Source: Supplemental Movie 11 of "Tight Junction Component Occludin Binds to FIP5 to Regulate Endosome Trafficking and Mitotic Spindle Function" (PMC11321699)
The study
The authors ask what OCLN does in mouse mammary epithelial cells, both in gland branching and in cell division. They use Ocln-null mice and HC11 cells (a mouse mammary epithelial line) in which Ocln was knocked out by CRISPR. FIP5 (RAB11FIP5) is an adaptor of the endosomal GTPase RAB11.

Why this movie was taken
It belongs to a set comparing FIP5 in control and Ocln-null HC11 cells during mitosis. The text and the label in the frames point to an Ocln-null cell, although the file's own caption does not give the genotype. Red is mCherry-FIP5, delivered by lentivirus; white/grey is H2B-eGFP, marking chromosomes. Centrosomes are not marked in the colours shown. Single panel, live fluorescence imaging. The printed clock, apparently h:min:s, runs from 00:00:00 to 01:38:00, about 2 min per frame if frames are evenly spaced. No scale bar is visible in the frames supplied.

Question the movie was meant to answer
Where in the cell is FIP5 when Ocln is missing, and does its distribution change over time as the chromosomes change?

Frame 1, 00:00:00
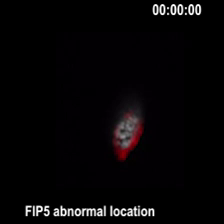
This is a mouse mammary epithelial cell, apparently lacking the tight junction protein Occludin, and we are following its endosomal traffic as its chromosomes change. FIP5 binds RAB11 on recycling endosomes and helps link them to motors such as kinesin-2 [PMC4976216]. In other cultured cells, RAB11 endosomes gather at the mother centriole in interphase, and in metaphase they carry the pole components pericentrin and gamma-tubulin [PMC8933627]. The experiment asks where FIP5 goes when Occludin is absent. Centrosomes are unmarked, so any link to a pole must be inferred from chromosome geometry.

At the start the cell has an intact-looking oval nucleus: H2B fills it as a coarse network around dark gaps, probably nucleoli, with no separate condensed chromosomes or metaphase plate. That fits interphase, perhaps late G2 or very early prophase, but one frame cannot distinguish them. mCherry-FIP5 lies outside the chromatin and is strongly lopsided, packed into the cytoplasm at one end of the nucleus and along one flank, with only a small patch toward the opposite end. The nucleus fades into blur toward that same FIP5-poor end, so an oblique optical section may exaggerate the asymmetry. A one-sided pool could also be an ordinary pericentrosomal compartment, so it does not by itself show the "abnormal location" in the label. The test is whether FIP5 redistributes once the chromosomes condense.

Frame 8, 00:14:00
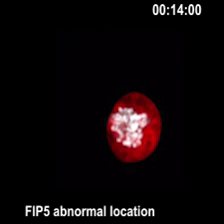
The cell has entered mitosis, going from prophase to prometaphase within 14 minutes, so the opening frame is best re-read as late G2 or early prophase. By 7 minutes the chromatin has resolved into threads inside a still oval nucleus, while FIP5 bulges along the same flank. By 14 minutes the cell is round and the chromosomes form a bright, lumpy, off-centre cluster with no plate. The nuclear envelope has probably broken down: the smooth nuclear outline is gone and mCherry-FIP5 reaches in among the chromosomes.

FIP5 now fills the cytoplasm, still stronger on the flank that held the earlier pool, with no paired foci that would suggest two spindle poles. Mitotic dispersal of endosomes, release of FIP5 from membranes, or overexpression could each spread it this way. Rounding also brings more of the cell into focus, so the brighter signal need not mean more FIP5. Whether this lopsidedness is due to Occludin loss needs the control cell.

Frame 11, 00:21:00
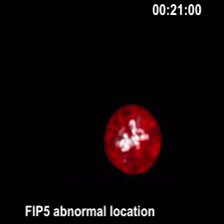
The chromosomes are probably congressing, though they have not yet formed a metaphase plate. In 7 minutes the broad cluster has given way to a smaller, more central and roughly transverse band, with arms still jutting out and a few faint pieces of chromatin lying off it on both sides. In prometaphase, kinetochore microtubules and motors pull chromosomes toward the spindle equator, and stragglers are normal this early. The band cannot be read as compaction alone: total H2B in view has fallen by about half, and chromosomes do not lose DNA, so many of them probably lie outside the focal plane. The stragglers therefore cannot be called misaligned yet.

mCherry-FIP5 has become more even: the flank pool has largely given way to mottled patches throughout the cytoplasm, so the earlier asymmetry did not persist strongly. If the band is the forming plate, the poles should lie on either side of it, roughly along the cell's longer axis, yet neither region shows a distinct FIP5 focus. That fits failed pole recruitment, but excess soluble FIP5 could mask a small pole pool, or the poles could be out of focus.

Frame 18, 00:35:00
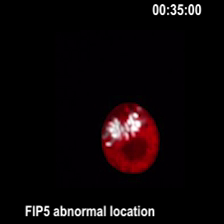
The cell is still in prometaphase, its chromosomes have become clearly off-centre, and its cytoplasm has sorted into FIP5-rich and FIP5-poor regions. By 28 minutes the chromosomes lie nearer one end of the cell, roughly a third of a cell radius from its centre, and a rounded zone with about a third less mCherry-FIP5 than its surroundings has appeared on their other side; both persist at 35 minutes. Mitotic spindles sit in a zone free of endomembranes [PMC10336565], so this could be a half-spindle. But a strip of FIP5-containing cytoplasm already separates it from the chromosomes, so a vacuole or other organelle-free region is equally possible. FIP5 fills the cytoplasm around the zone and is weak beyond the chromosomes, so the evenness at 21 minutes was transient. No strong focus marks a likely pole; a faint speck near the chromosome-side end cannot be assigned to one.

The rod-like chromosome jutting toward that end at 28 minutes is no longer distinct, and the band is more compact but still two-lobed, with outlying pieces. The lobes were joined from the start, so this is more likely incomplete alignment than anaphase. The off-centre band could reflect a displaced or unbalanced spindle, but spindle markers would be needed to tell.

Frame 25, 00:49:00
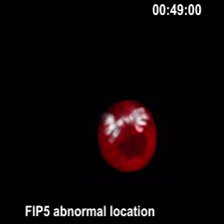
The cell is still bringing its chromosomes into line and has not entered anaphase. The outlying pieces seen at 35 minutes are no longer distinct, and the uneven clusters have become one continuous bow-tie: a thin, well-aligned middle with flared ends whose arms splay toward the larger cytoplasmic side. Kinetochore pulling has probably aligned the middle first. The flares may be peripheral chromosomes with trailing arms, a ring-like plate cut in section, or poorly aligned chromosomes. About 35 minutes after likely envelope breakdown, this is not clearly a checkpoint delay. The bow-tie stays off-centre, but in a companion movie a cell labelled control holds its chromosomes at least as far off-centre and still separates two sets, so position alone is not abnormal.

mCherry-FIP5 remains diffuse, stronger on the larger side, and the earlier speck has gone, so there is still no lasting pole focus. The FIP5-poor zone persists and has grown somewhat, to about a tenth of the cell's section, still with a strip of FIP5-containing cytoplasm between it and the chromosomes. A half-spindle should reach the kinetochores, and in that control a similar dim zone does abut the chromosomes. A vacuole therefore stays in play: in gut epithelial cells lacking the recycling-endosome motor myosin Vb, giant late-endosomal vacuoles alter spindle orientation [PMC6855566].

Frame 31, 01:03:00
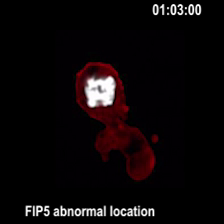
The cell has constricted its cortex strongly and carried its chromatin off to one side, while all the chromatin in view stays in one lobe. At 56 minutes it was still a smooth, slightly lengthening oval with an uneven chromosome band. Seven minutes later a narrow neck joins the chromatin-bearing lobe to a bent, bulging lobe without visible H2B, and the chromatin has shifted about half a former cell diameter, almost wholly outside the cell's previous outline; stage drift may contribute. Normal anaphase should put a chromosome set on each side of a furrow. This could be cleavage without proper segregation, but violent cortical blebbing, mitotic cell death, or a sister set out of focus also fit. Irregular protrusions and a small separate FIP5-positive body favour disturbed, probably actomyosin-driven, contractility.

The chromatin is one compact, notched block with a small central gap and more H2B in view than at 56 minutes: an unseparated mass, a tilted rosette, or two closely apposed sets in early anaphase. mCherry-FIP5 occupies both lobes, faintly edging the cortex, with no convincing pole focus. Its dimming could reflect focus or display scaling rather than loss. A FIP5-poor zone lies in the chromatin-free lobe, possibly the earlier one carried along.

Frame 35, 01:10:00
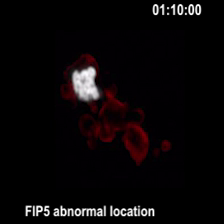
The cell's cortex has gone into violent blebbing, while its chromatin still shows no separation into two sets. Within 7 minutes the two-lobed body has become a cluster of rounded blebs and fragments, and a second, fainter FIP5-positive body now lies beyond the first; thin connections could lie outside the optical section. Two readings remain. Small blebs at the poles are normal in anaphase, when they relieve pressure as the furrow tightens, and HeLa cells with a weakened cortex bleb more [PMC8065111]. Here most blebs surround the chromatin-free cytoplasm, so this could be an exaggerated, unbalanced anaphase contraction. In another cell of this study, labelled for abnormal nuclear division, comparable blebbing accompanies chromatin stretching and settles within about 20 minutes. Apoptotic contraction driven by ROCK and myosin is the alternative, but no death marker is present. Phototoxicity or lentiviral expression could contribute as readily as Occludin loss.

All visible H2B remains in one lumpy, chromosome-textured block at one end, with no second set and no scattered apoptotic chromatin balls. mCherry-FIP5 now outlines many blebs around dim interiors, with only patchy signal around the chromatin. That could mean membrane-associated FIP5, or cytoplasm squeezed to the edges or lost. Either way, FIP5's position now reflects a violently deforming cell and says little about spindle-pole recruitment.

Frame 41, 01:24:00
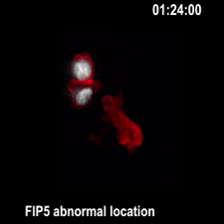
The cell has split its chromatin in two and appears to be leaving mitosis. This makes death a poor reading of the blebbing at 70 minutes. By 77 minutes the single block had given way to two masses, unequal in the plane of view by about two to one; by 84 minutes both are smoother ovals with dimmer, textured H2B. That fits decondensation in telophase rather than apoptotic fragmentation. The earlier block may have held two closely apposed sets, but equal segregation cannot be judged.

mCherry-FIP5 forms a clear bar between the masses as soon as they are apart at 77 minutes, more than twice as bright as the chromatin-free cytoplasm, and it is brighter still at one end by 84. It probably marks a cleavage boundary, with each mass in its own FIP5-edged compartment. In MDCK cells, FIP5 endosomes travel along central-spindle microtubules to the midbody in late telophase [PMC4976216], so this could be delivery, though apposed membranes or squeezed cytoplasm would look similar.

The rest of the cytoplasm has drawn its blebs together and at 84 minutes shows no bridge to the nuclei. But both the FIP5 area and the H2B in view fall by about a third in this step, so the section has probably shifted and a bridge could be out of plane. It has neither a nucleus nor the blur one just out of focus would give, so it may be anucleate, as severely misplaced contractility would leave it.

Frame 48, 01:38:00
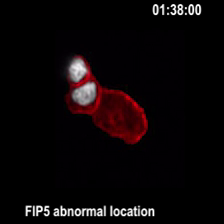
The cell is finishing mitotic exit: its two chromatin masses have become fuller, interphase-like nuclei, and the violent blebbing has ended. The cytoplasm without visible H2B, still lobed at 91 minutes but again touching the nuclear pair, is a smooth oval pressed against it by 98 and makes up about 60% of the cell's section. Its cortex has probably relaxed and respread, which further weakens death, although swelling of a failing fragment could look similar. The nuclei trade places as the larger one, so focus or tilt still prevents judging segregation. At 91 minutes H2B also links the two nuclei around one end of the FIP5 boundary, at roughly half nuclear brightness; by 98 the gap is clear. That could be overlap in the optical section or a short-lived chromatin bridge.

mCherry-FIP5 now lines the cell edges and the boundaries between compartments. The bar between the nuclei persists as one continuous band that joins the edge lining, and no compact midbody-like spot stands out on it, which favours apposed membranes over a single midbody-directed pool. A similar line borders the H2B-free body, so it may be a separate cytoplast. The renewed contact makes the gap at 84 minutes less certain, and hidden continuity or an out-of-focus nucleus remains possible.

FIP5 never formed a lasting pole-like focus in the images of this cell. Attributing that to Occludin loss requires centrosome markers and matched control cells.

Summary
FIP5 links RAB11 recycling endosomes to motors. In other cultured cells, RAB11 endosomes associate with centrosomes and, in metaphase, carry pole components [PMC8933627]; FIP5 endosomes later travel along the central spindle to the midbody [PMC4976216]. This mammary cell, apparently Ocln-null, began with FIP5 packed at one end and along one flank of an intact-looking, partly out-of-focus nucleus (0 min). By 14 min it had rounded, its chromosomes had condensed and its nuclear envelope had probably broken down. FIP5 spread through the cytoplasm, patchy at 21 min and, from 28 min, arranged around a FIP5-poor zone. The chromosomes became off-centre by 28 min and congressed slowly into a bow-tie by 49 min. Between 56 and 63 min the cell constricted and its chromatin shifted about half a cell diameter, and by 70 min it had blebbed violently while its visible chromatin stayed in one block. That block had become two masses by 77 min, already divided by a clear FIP5 bar, and they took on interphase-like nuclear form by 98 min. FIP5 now lined the cell edges and the boundary between the nuclei. The cell survived to the end of the movie, leaving a large cytoplasmic body without visible chromatin. Distinct images are 7 min apart, so anaphase separation itself was not clearly caught.

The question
Partly answered. FIP5's distribution does change as the chromosomes change: perinuclear and one-sided at 0 min, dispersed through the cytoplasm from 14 to 56 min, around blebs at 70 min, and along cell edges and the internuclear boundary from 77 to 98 min. I saw no lasting paired foci where poles would be expected (21 and 49 min are most useful), which fits the label's "abnormal location". The movie cannot show that FIP5 is missing from centrosomes, because these are unmarked and overexpressed or out-of-focus FIP5 could hide or miss a pole pool. A companion movie pairs one cell labelled control with one labelled Ocln-null, with a cytoplasmic marker that is probably FIP5. Before anaphase neither shows steady paired pole foci either; the marker is granular. In telophase the control gathers it into one bright cluster beside a chromosome set, whereas this cell never does. One cell each, with uncertain marker identity, cannot show that Occludin loss is responsible.

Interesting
1. The cell may have put both chromatin masses on one side and left a large anucleate cytoplast (70 to 98 min). Mismatch between spindle and cortex is possible, but an off-centre plate is not enough to explain it: the companion control's plate is at least as far off-centre and still divides into two chromatin-bearing daughters. Confidence is moderate; no out-of-focus H2B blur appears in the body, but a nucleus farther out of plane is possible. Test with z-stacks, tubulin and membrane markers, and many cells of both genotypes.

2. Violent blebbing was followed by recovery, so the cortex was probably unbalanced or over-contractile for a time rather than dying. Similar blebbing and recovery accompany a strongly unequal division in the study's movie labelled "Abnormal nuclear division", whose frames do not give the genotype. The recovery in shape is clear; the cause is uncertain, and phototoxicity is possible. Test with myosin and anillin reporters, mild ROCK inhibition, lower light and a caspase sensor.

3. FIP5 shifted from diffuse in mitosis to edge-lined at exit, with a continuous band between the nuclei. This could be renewed endosome or membrane association, or cytoplasm squeezed thin. Confidence in the shift is high, in its meaning low. Test with RAB11 and membrane co-labelling, a soluble mCherry control and endogenously tagged FIP5.

